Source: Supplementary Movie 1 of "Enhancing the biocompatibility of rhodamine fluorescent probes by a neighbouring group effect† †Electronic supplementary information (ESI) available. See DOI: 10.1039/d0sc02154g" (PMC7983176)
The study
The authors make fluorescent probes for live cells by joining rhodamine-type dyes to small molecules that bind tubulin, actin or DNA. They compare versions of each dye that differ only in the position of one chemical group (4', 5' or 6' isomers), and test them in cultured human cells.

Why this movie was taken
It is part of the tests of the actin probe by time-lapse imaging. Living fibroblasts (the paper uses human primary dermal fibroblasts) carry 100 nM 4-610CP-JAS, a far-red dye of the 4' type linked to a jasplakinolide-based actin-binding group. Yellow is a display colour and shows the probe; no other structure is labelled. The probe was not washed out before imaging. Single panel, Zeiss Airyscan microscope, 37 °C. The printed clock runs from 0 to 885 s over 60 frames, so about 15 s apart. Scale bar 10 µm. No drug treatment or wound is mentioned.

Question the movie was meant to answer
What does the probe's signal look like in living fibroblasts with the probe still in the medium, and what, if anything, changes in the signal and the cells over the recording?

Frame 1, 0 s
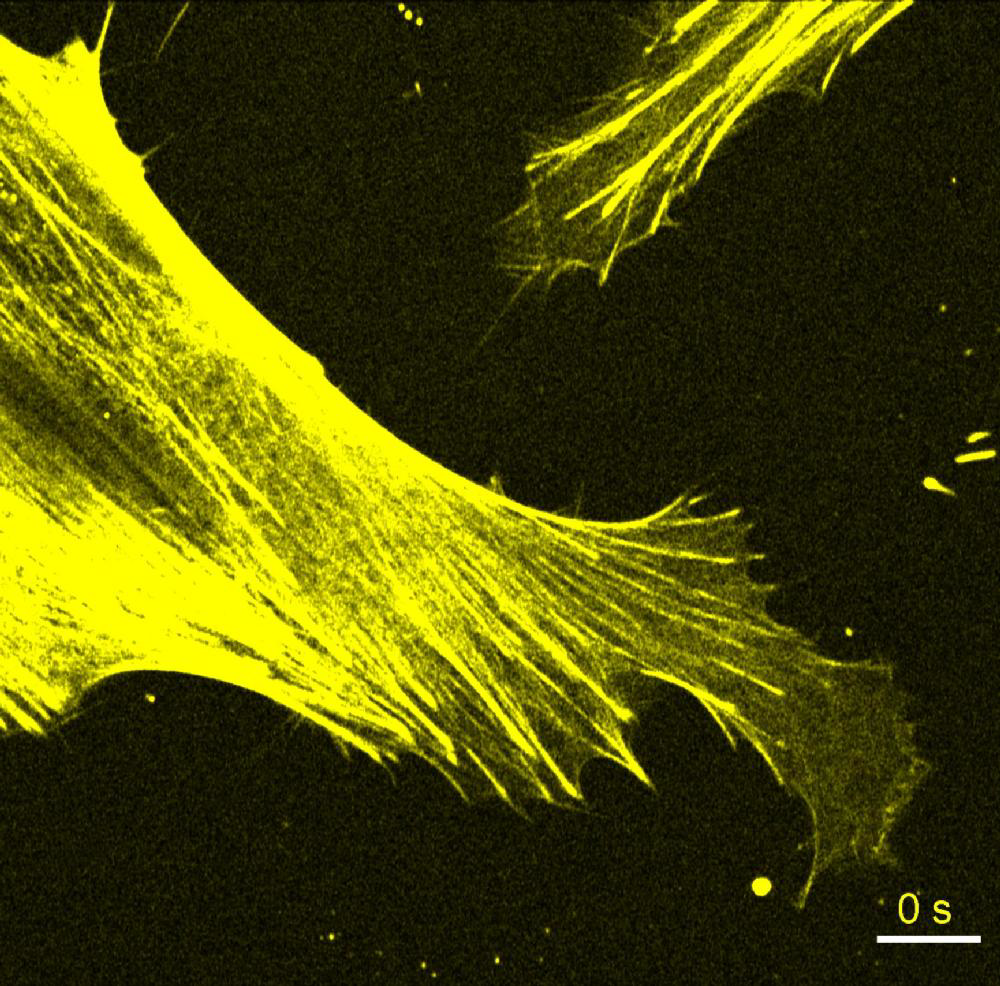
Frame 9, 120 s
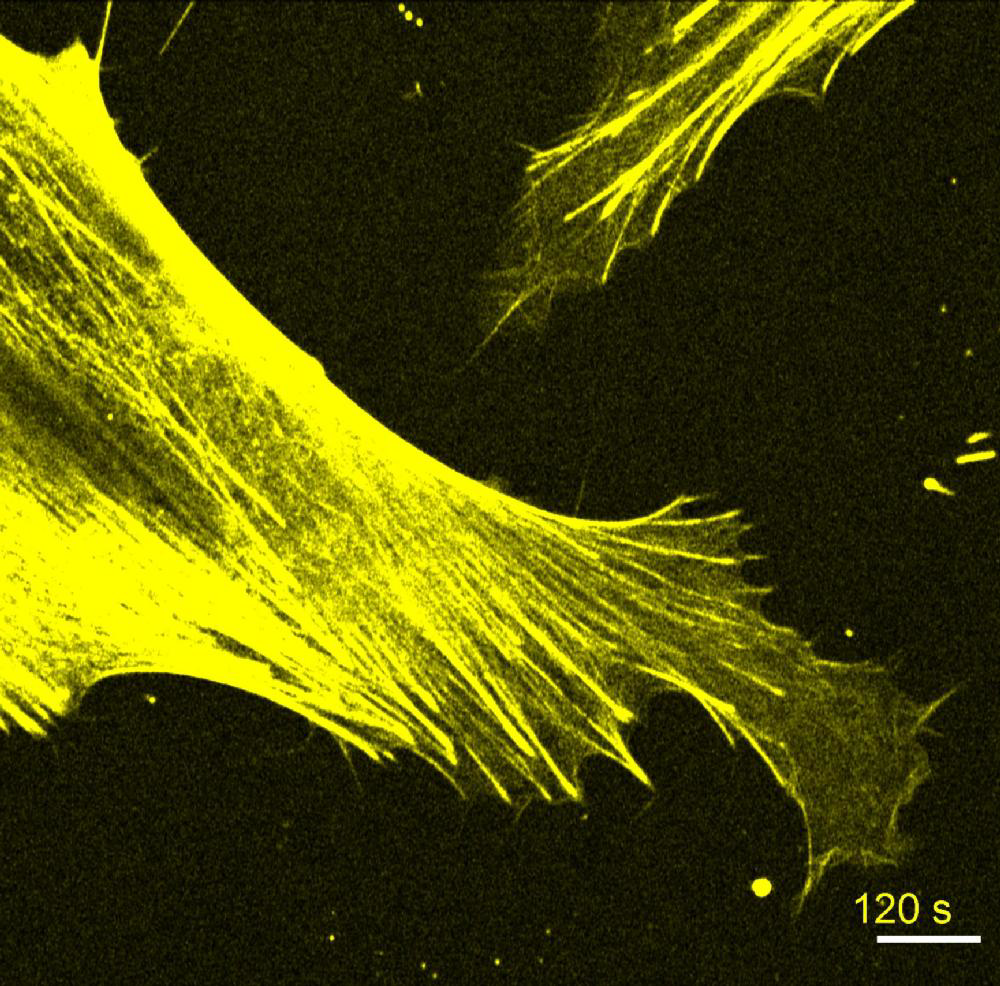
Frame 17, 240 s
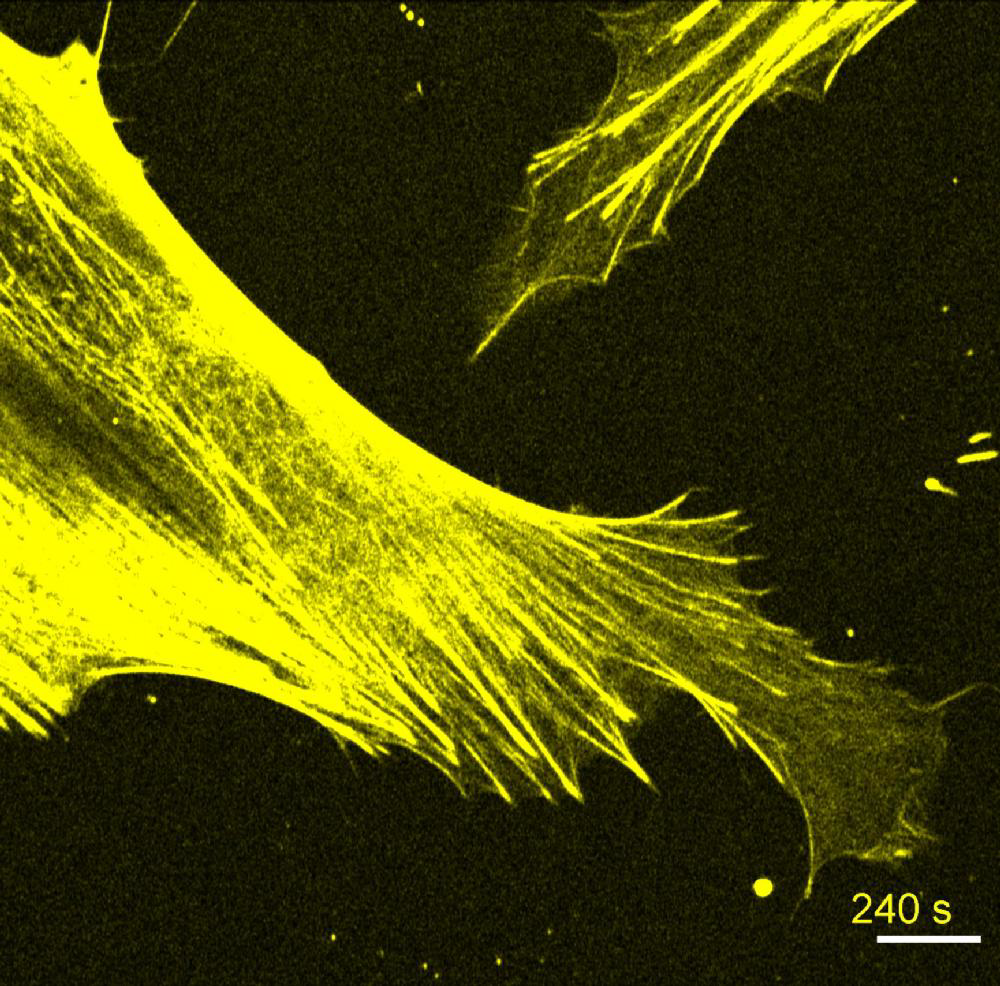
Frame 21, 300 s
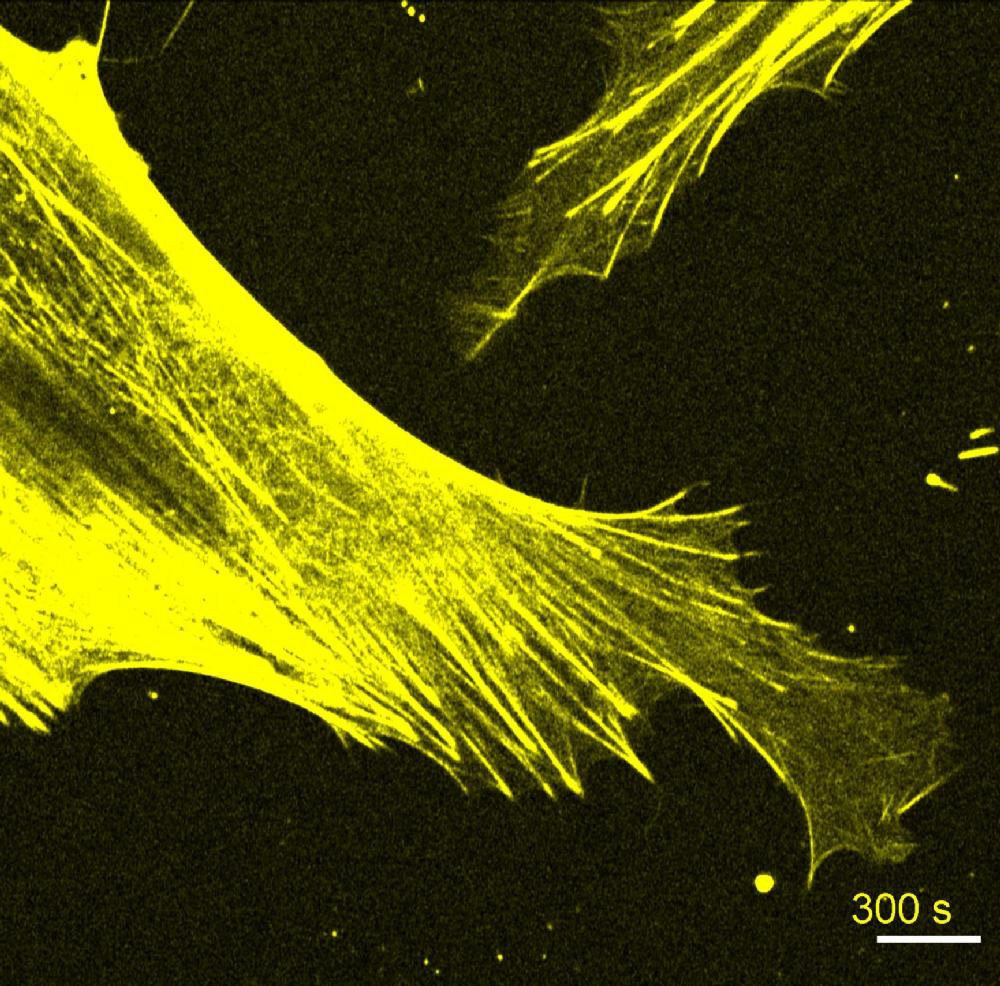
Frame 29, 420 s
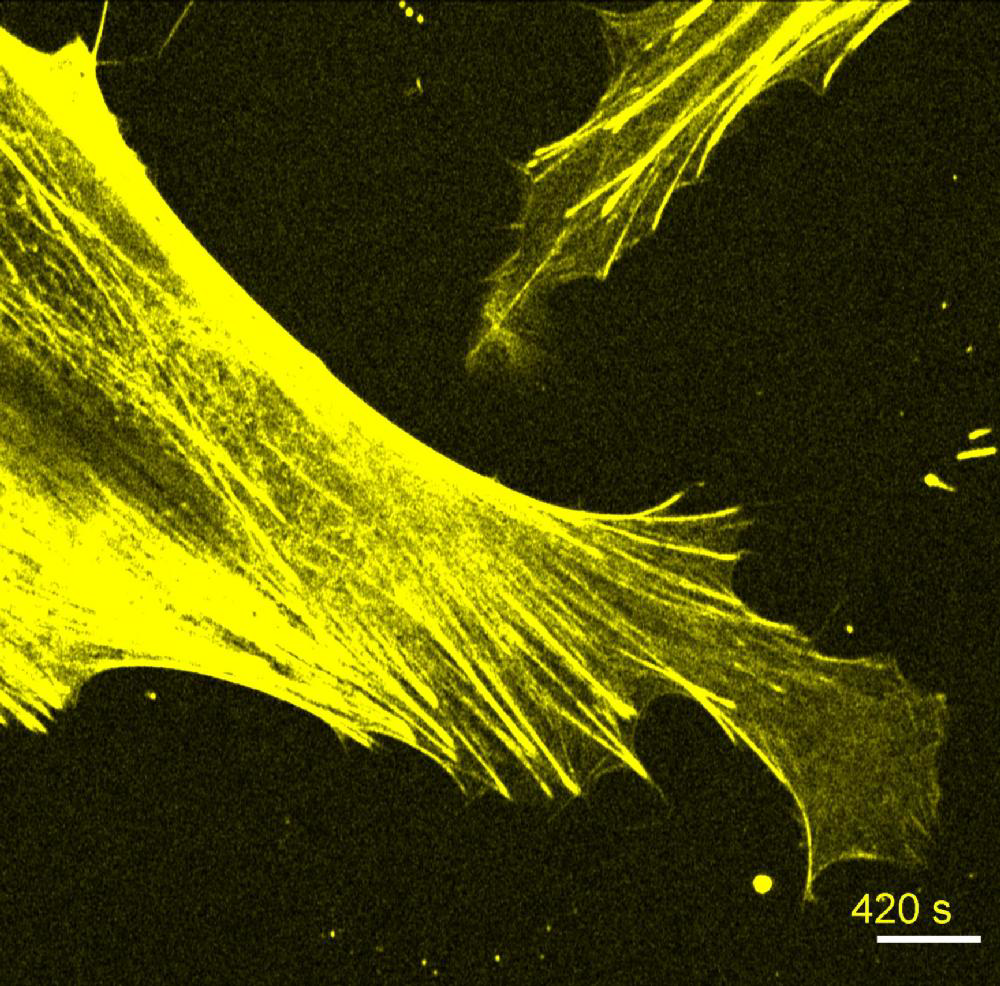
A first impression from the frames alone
The central actin mesh changes from fine speckle to short filaments and curved bundles without clear overall brightening. Frames: early close-ups show a mostly granular mesh. From about frame 27-31, and more clearly in frames 43-60, short bars, curved threads and small net-like links stand out in the same place, and a fine diagonal bundle that is barely visible early becomes distinct. The notes tracked only this region's brightness, which stayed level, so the change in texture went unreported. Inference: cortical or dorsal F-actin may be coarsening into bundles by myosin pulling or cross-linking. A slow jasplakinolide effect is also possible, since jasplakinolide is known to stabilise filaments and promote their assembly. If so, edge motility would be a poor test of whether the probe disturbs the cell.

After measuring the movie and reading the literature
One faint actin bundle sharpens and shifts
In one living fibroblast a faint actin bundle that was already present becomes about two to three times more distinct over 15 minutes while moving outward with the cell's edge, but only about half of the surrounding network becomes more textured, so a general coarsening is not shown.

The first reader saw the central actin mesh of one large fibroblast change from speckle to short filaments and bundles. The test that goes most against this is a tile count. Texture rose clearly in only 8 of 17 mesh tiles, was flat in 7 and fell in 2. The rest of the same cell was also mixed (15 of 68 rose, 14 fell), and the difference is not significant (p = 0.06 and 0.31). The tip lamella changed more than the mesh (8 of 11 tiles rose), and the second cell hardly changed (2 of 12). A coarsening of the mesh as a whole is therefore not shown.

What remains is narrower. In a hand-drawn part of the upper mesh, structure persisting between frames rose by about a quarter to a third, with nearly level brightness and unchanged noise. The rise survives when the region moves with the cell. One diagonal bundle, already visible when the first frames are averaged, became about two to threefold more distinct, then partly faded. It moved 1.2-1.6 µm outward, as the upper edge also moved out. The early speckle is partly single-frame noise.

The cause is untested. I favour ordinary actin remodelling during a shape change, at about 55%. Thin bundles emerging from cortical mesh are known (PMC7877910), but there is no myosin or adhesion label here. A change in cell height that brings existing filaments into the optical section is nearly as plausible, and suits the rise and fall. Debris on the glass argues against large stage defocus in the first half, but not against movement of the cell surface.

A probe effect cannot be excluded without a probe-free cell. A related jasplakinolide probe gives more and thicker central fibres after hours (PMC12684325). The texture gain is not confined to the mesh, so I no longer use locality against this rival; the many tiles that fall, and the nearly unchanged second cell, still make it unlikely as the main cause.

The paper's text, Figs. 3-5, ESI Figs. 13 and 16 and the movie captions do not report or plot the change. No other movie of the paper can test it. This is one bundle in one of two cells, in display-scaled, partly clipped data, and I rate it low. A z-stack with a myosin marker, and a cell without the probe, would decide.

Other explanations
1) Height change of the cell surface bringing an existing bundle and net into the fixed optical section, about 33%. FOR: structures already in frames 1-8; rise then fall. AGAINST: debris on the glass shows no trend over frames 1-30 and the fan does not blur, which argues against stage-wide defocus. The debris is display-saturated and cannot report the height of the upper surface. Needs a z-stack; not excluded.

2) Jasplakinolide-type effect of the 100 nM probe as main cause, about 7%. FOR: a related probe gives more and thicker central fibres (PMC12684325); texture rises are not confined to the mesh (15 of 68 other tiles, 8 of 11 lamella tiles). AGAINST: 14 of 68 other tiles fall, and in the equally exposed second cell only 2 of 12 rise. Needs a probe-free control; a contribution is open. My earlier argument that the change is strictly local is withdrawn.

3) Noise, drift, loading, bleaching or clipping alone, about 5%. AGAINST: covariance measure, unchanged noise, level mesh mean, 0.7-2.6% clipped pixels in the region. The thick upper band is too clipped to judge.

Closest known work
Nearest: PMC7877910 (passages opened): thin cortical stress fibres arise from ventral actin mesh in U2OS cells and MEFs through myosin IIA pulses; half-life about 25 min, range minutes to over 1.5 h. Same: thin bundles become distinct in mesh over minutes. Differs: LifeAct, TIRF and vinculin establish de novo assembly there; here the bundle pre-exists, and depth, adhesions and myosin are unknown. Left as new: only that one pre-existing bundle gains contrast while moving with the edge in one probe-labelled primary fibroblast.

PMC4714978 (passages opened): arcs fuse during centripetal flow into thicker bundles. Here movement is outward and no fusion is shown.

PMC12684325 (passages opened): SiR-actin, also jasplakinolide-based, gives more and thicker central stress fibres than SiR-XActin. Other dye and cells, staining of hours, often higher dose.

PMC6611809 (not opened, abstract only): jasplakinolide nucleates, polymerises and stabilises F-actin.

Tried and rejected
Region-wide or mesh-specific coarsening: not supported by the tile count (8 of 17; p = 0.06 and 0.31). My earlier claim that the change is local, based on hand-drawn regions, was dropped for the same reason. Fixed region as cause of the rise: rejected, as a co-moving region gives the same. Noise as the whole cause: rejected. Lateral drift: corrected; the first registration had faults near frames 43-54 and was redone. Large stage defocus: no debris trend over frames 1-30; a roughly 5-20% fall from about frame 47 could affect late frames. Loading or bleaching: opposite trends in one cell, lamella 57.6 -> 79.6 and a dark inner zone 139 -> 103, though lamella loading is not excluded. Single-frame coherence was too noisy. Net persistence gave no consistent early/late difference over three patches.

